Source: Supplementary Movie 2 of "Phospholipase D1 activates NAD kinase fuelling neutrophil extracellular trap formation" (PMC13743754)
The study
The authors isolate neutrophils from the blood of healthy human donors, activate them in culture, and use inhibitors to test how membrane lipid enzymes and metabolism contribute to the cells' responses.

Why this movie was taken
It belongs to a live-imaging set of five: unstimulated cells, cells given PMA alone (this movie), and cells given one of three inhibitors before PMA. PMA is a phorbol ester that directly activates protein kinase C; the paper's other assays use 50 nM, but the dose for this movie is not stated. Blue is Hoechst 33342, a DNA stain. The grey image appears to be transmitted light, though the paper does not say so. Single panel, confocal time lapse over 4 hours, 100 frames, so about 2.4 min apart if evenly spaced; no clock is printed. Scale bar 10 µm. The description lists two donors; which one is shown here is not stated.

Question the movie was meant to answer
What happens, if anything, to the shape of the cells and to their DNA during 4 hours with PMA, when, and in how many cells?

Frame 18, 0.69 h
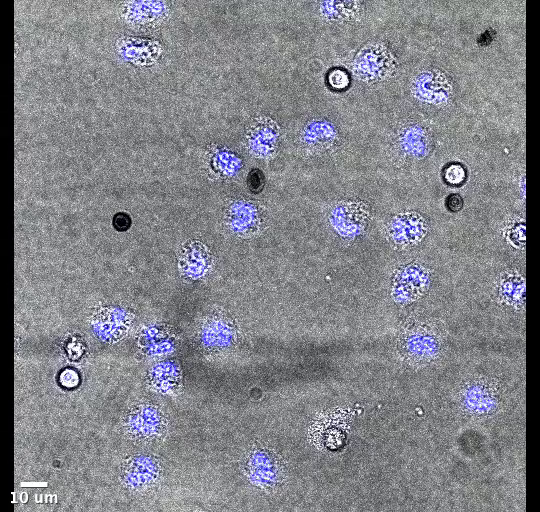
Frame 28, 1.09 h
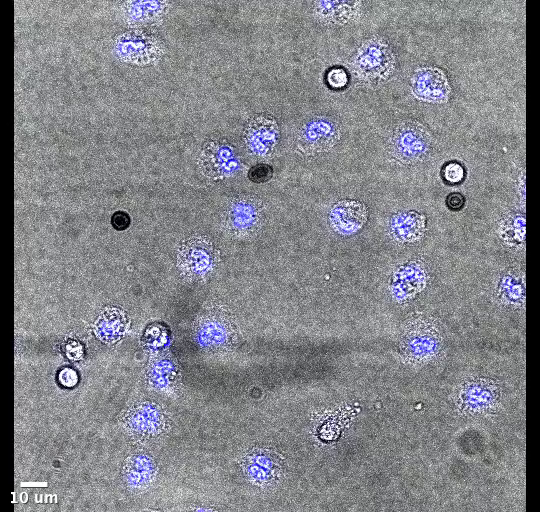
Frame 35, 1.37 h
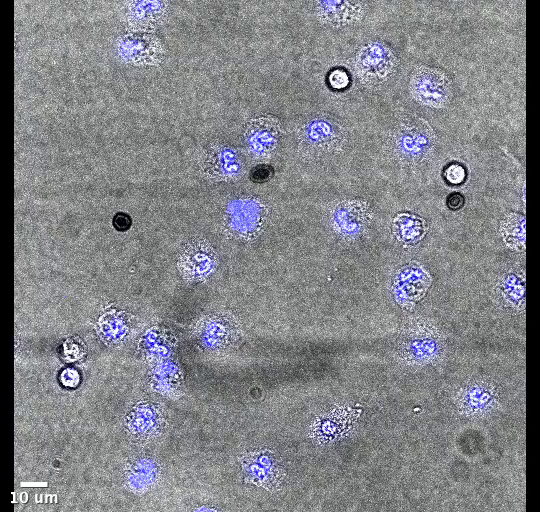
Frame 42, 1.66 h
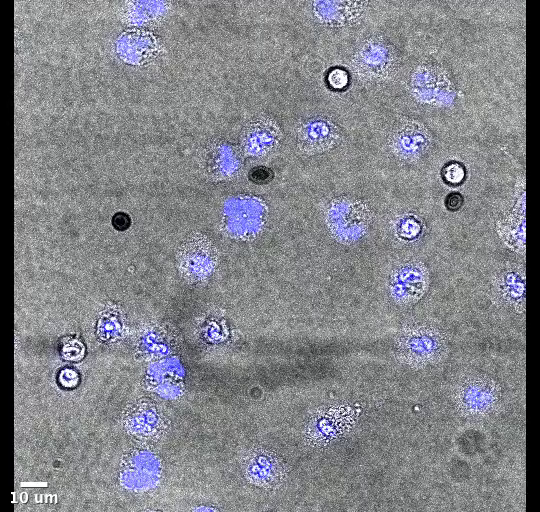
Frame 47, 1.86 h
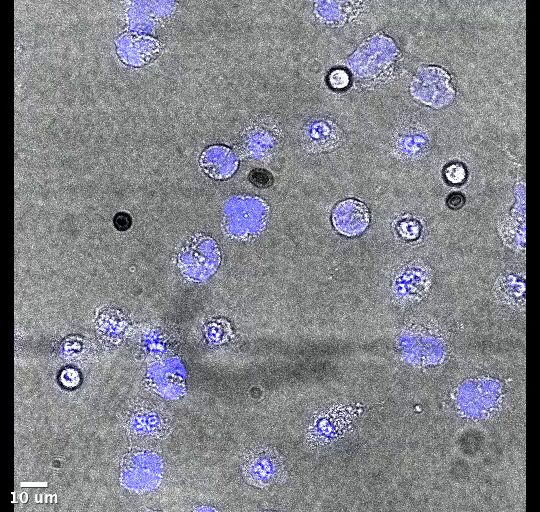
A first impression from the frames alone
Cells that stay contracted, or hold a tightly drawn-in nucleus, longest are among the last to decondense or never do. Seen: the small cell is a refractile sphere from about 0.6 to 1.86 h and fills with DNA only after 3.1 h. The cell right of the lower group is compact and dark-rimmed around 1.45-2.06 h and expands from 3.19 h. The cell right of the former crescent cell is contracted at about 1.3-1.9 h and never loosens. The cell right of the tilted red cell holds the most tightly drawn-in nucleus and fills only near 3.1 h. The earliest two responders stay flat throughout and are never refractile. Brief contraction (lower-group cell at 1.09 h, cell below and left of the first responder near 0.9 h) does not delay entry as much. Inference: sustained cortical contraction or nuclear compaction may delay chromatin loosening, or both may mark a weaker PKC/oxidase response. The notes treat contraction as not marking commitment, but its duration may still predict timing. Few cells, picked after the fact.

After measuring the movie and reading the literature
Neutrophils that briefly round up may decondense later
In one PMA movie, all 7 of 27 neutrophils that briefly rounded up loosened their DNA at 2 h or later or not at all, against 5 of the other 20, but part of this gap is a counting bias, the rounded cells had flattened again long before loosening, and how tight the nucleus was did not predict timing.

First, what could not be settled: there is no second PMA-only field, the strict blinded test at 1.6 h was not significant (p=0.13), contraction duration did not significantly predict timing (p=0.17), and an objective rim score showed no correlation (p=0.60).

After PMA these neutrophils stay almost in place, so each can be followed from spread cell with a lobed nucleus to swollen cell filled with DNA. Of 27 tracked, 25 decondense, between about 1.2 and 3.1 h.

The cells the first reader named behave broadly as described. The small cell by the sphere is a refractile ball from about 0.55 to 1.8 h and fills near 3.0 h; the cell right of the lower group rounds at 1.5-2.1 h and fills near 3.1 h; the cell right of the former crescent rounds at 1.25-1.9 h and never fills. In all, seven cells round up. All seven loosen at 2.0 h or later or never, against 5 of the other 20.

That comparison flatters the idea: a cell that loosens at 1.4 h cannot round up at 1.5 h. Counting only rounding already begun, among cells not yet loosened, gives p=0.05 at 1.1 h, 0.01 at 1.6 h and 0.16 at 2.1 h. Shuffled grey-only crops gave p=0.05 by 1.1 h, and 0.13 or 0.03 by 1.6 h depending on strictness. A modest association with having rounded may remain.

The causal reading fares worse. The six rounded cells that loosen flatten again 0.75-1.8 h earlier; the seventh stays flat for 2.1 h without loosening. Contraction is not the brake released at entry, though a lasting after-effect is untested. Four of the nine latest or never-responding cells never round up.

The nuclear half fails. Footprint at 0.85-1.1 h does not predict entry (rho=-0.06), nor does the minimum once rounded cells are removed (rho=0.05). Shrinkage does in interior cells (rho=-0.49, p=0.017), but not once early refractile cells are excluded. In those cells saturated bright pixels hide the blue, so small footprints are unreliable.

Unstimulated cells are nearly all round and refractile, so transient rounding may signal a weak response; that is inference. With pan-PLD inhibitor one of about eight expanding cells had been dark-rimmed, but many flat cells also failed to expand.

The source material I read does not analyse this. The nearest paper opened, PMC6138659, describes rounding with chromatin expansion and fewer NETs after early ROCK inhibition; another found no dependence of PMA NETosis on spreading. What remains is a weak lead from seven cells.

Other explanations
1. Selection and immortal-time bias, no biological link: about 40%. For: p falls from 0.001 to 0.05 at 1.1 h, 0.16 at 2.1 h, 0.13 in strict blinded scoring. Against: 1.6 h landmark p=0.012; z=-2.4.
2. Sustained cortical contraction directly delays loosening: about 7%. For: order only. Against: 6 of 6 entering contracted cells re-flatten 0.75-1.8 h first and cell 12 re-flattens and never enters; PMC6138659 reports early ROCK inhibition reduces NETs. A delayed after-effect is not excluded.
3. Nuclear compaction delays loosening: about 4%. For: interior shrinkage rho=-0.49, p=0.017. Against: loses significance without refractile cells; all other nuclear measures null; most nuclei draw in before loosening, so late cells are seen there longer.
4. Different or damaged cells, for example cell 25 with granular debris: about 4%, could explain one or two cells; not testable with Hoechst alone.
5. Position or focus: neighbour clustering p=0.48, y rank p=0.07; unlikely.

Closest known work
Nearest: PMC6138659 (opened by passages), Chromatin swelling drives NET release. Same: live single human neutrophils in PMA, broad onset distribution, flatten then round up; early actin or ROCK inhibition reduces NETs; NETosis still occurs on poorly adhesive PLL-g-PEG. Differs: its rounding goes with chromatin expansion; here rounding is earlier, transient and reversed.
PMC6781793 (opened by passages): spreading area correlates with LPS-induced but not PMA-induced NETosis; population level, no single-cell timing; counts against a general link under PMA.
PMC10418979 (opened by passages): round and flattened cells coexist early after PMA; different cells at fixed times, no link to fate.
PMC7502743 (search hit only): early actin disassembly; not opened.
Left as possibly new: that early reversible rounding in single PMA-treated cells goes with later chromatin loosening, in 7 cells of one field.

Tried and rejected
Global-background brightness: separates most movie 1 round cells (49-81) from lower peaks (up to 26), but is biased by uneven illumination in the main movie. Local-background rim score: the persistent sphere scores about 145-160 and cell 18 peaks well above threshold, yet it is inflated in cells with neighbours or coarse granules (2, 20) and misses cell 17; its null is reported but weak. Automated 1.35x entry failed where saturation erased the footprint (15, 18, 25) and in cells 14, 17, 21, 22, so entries were checked by eye. One script ran out of memory and was rerun. Quantitative tracking of the pan-PLD movie was not done because its cells move and cross.

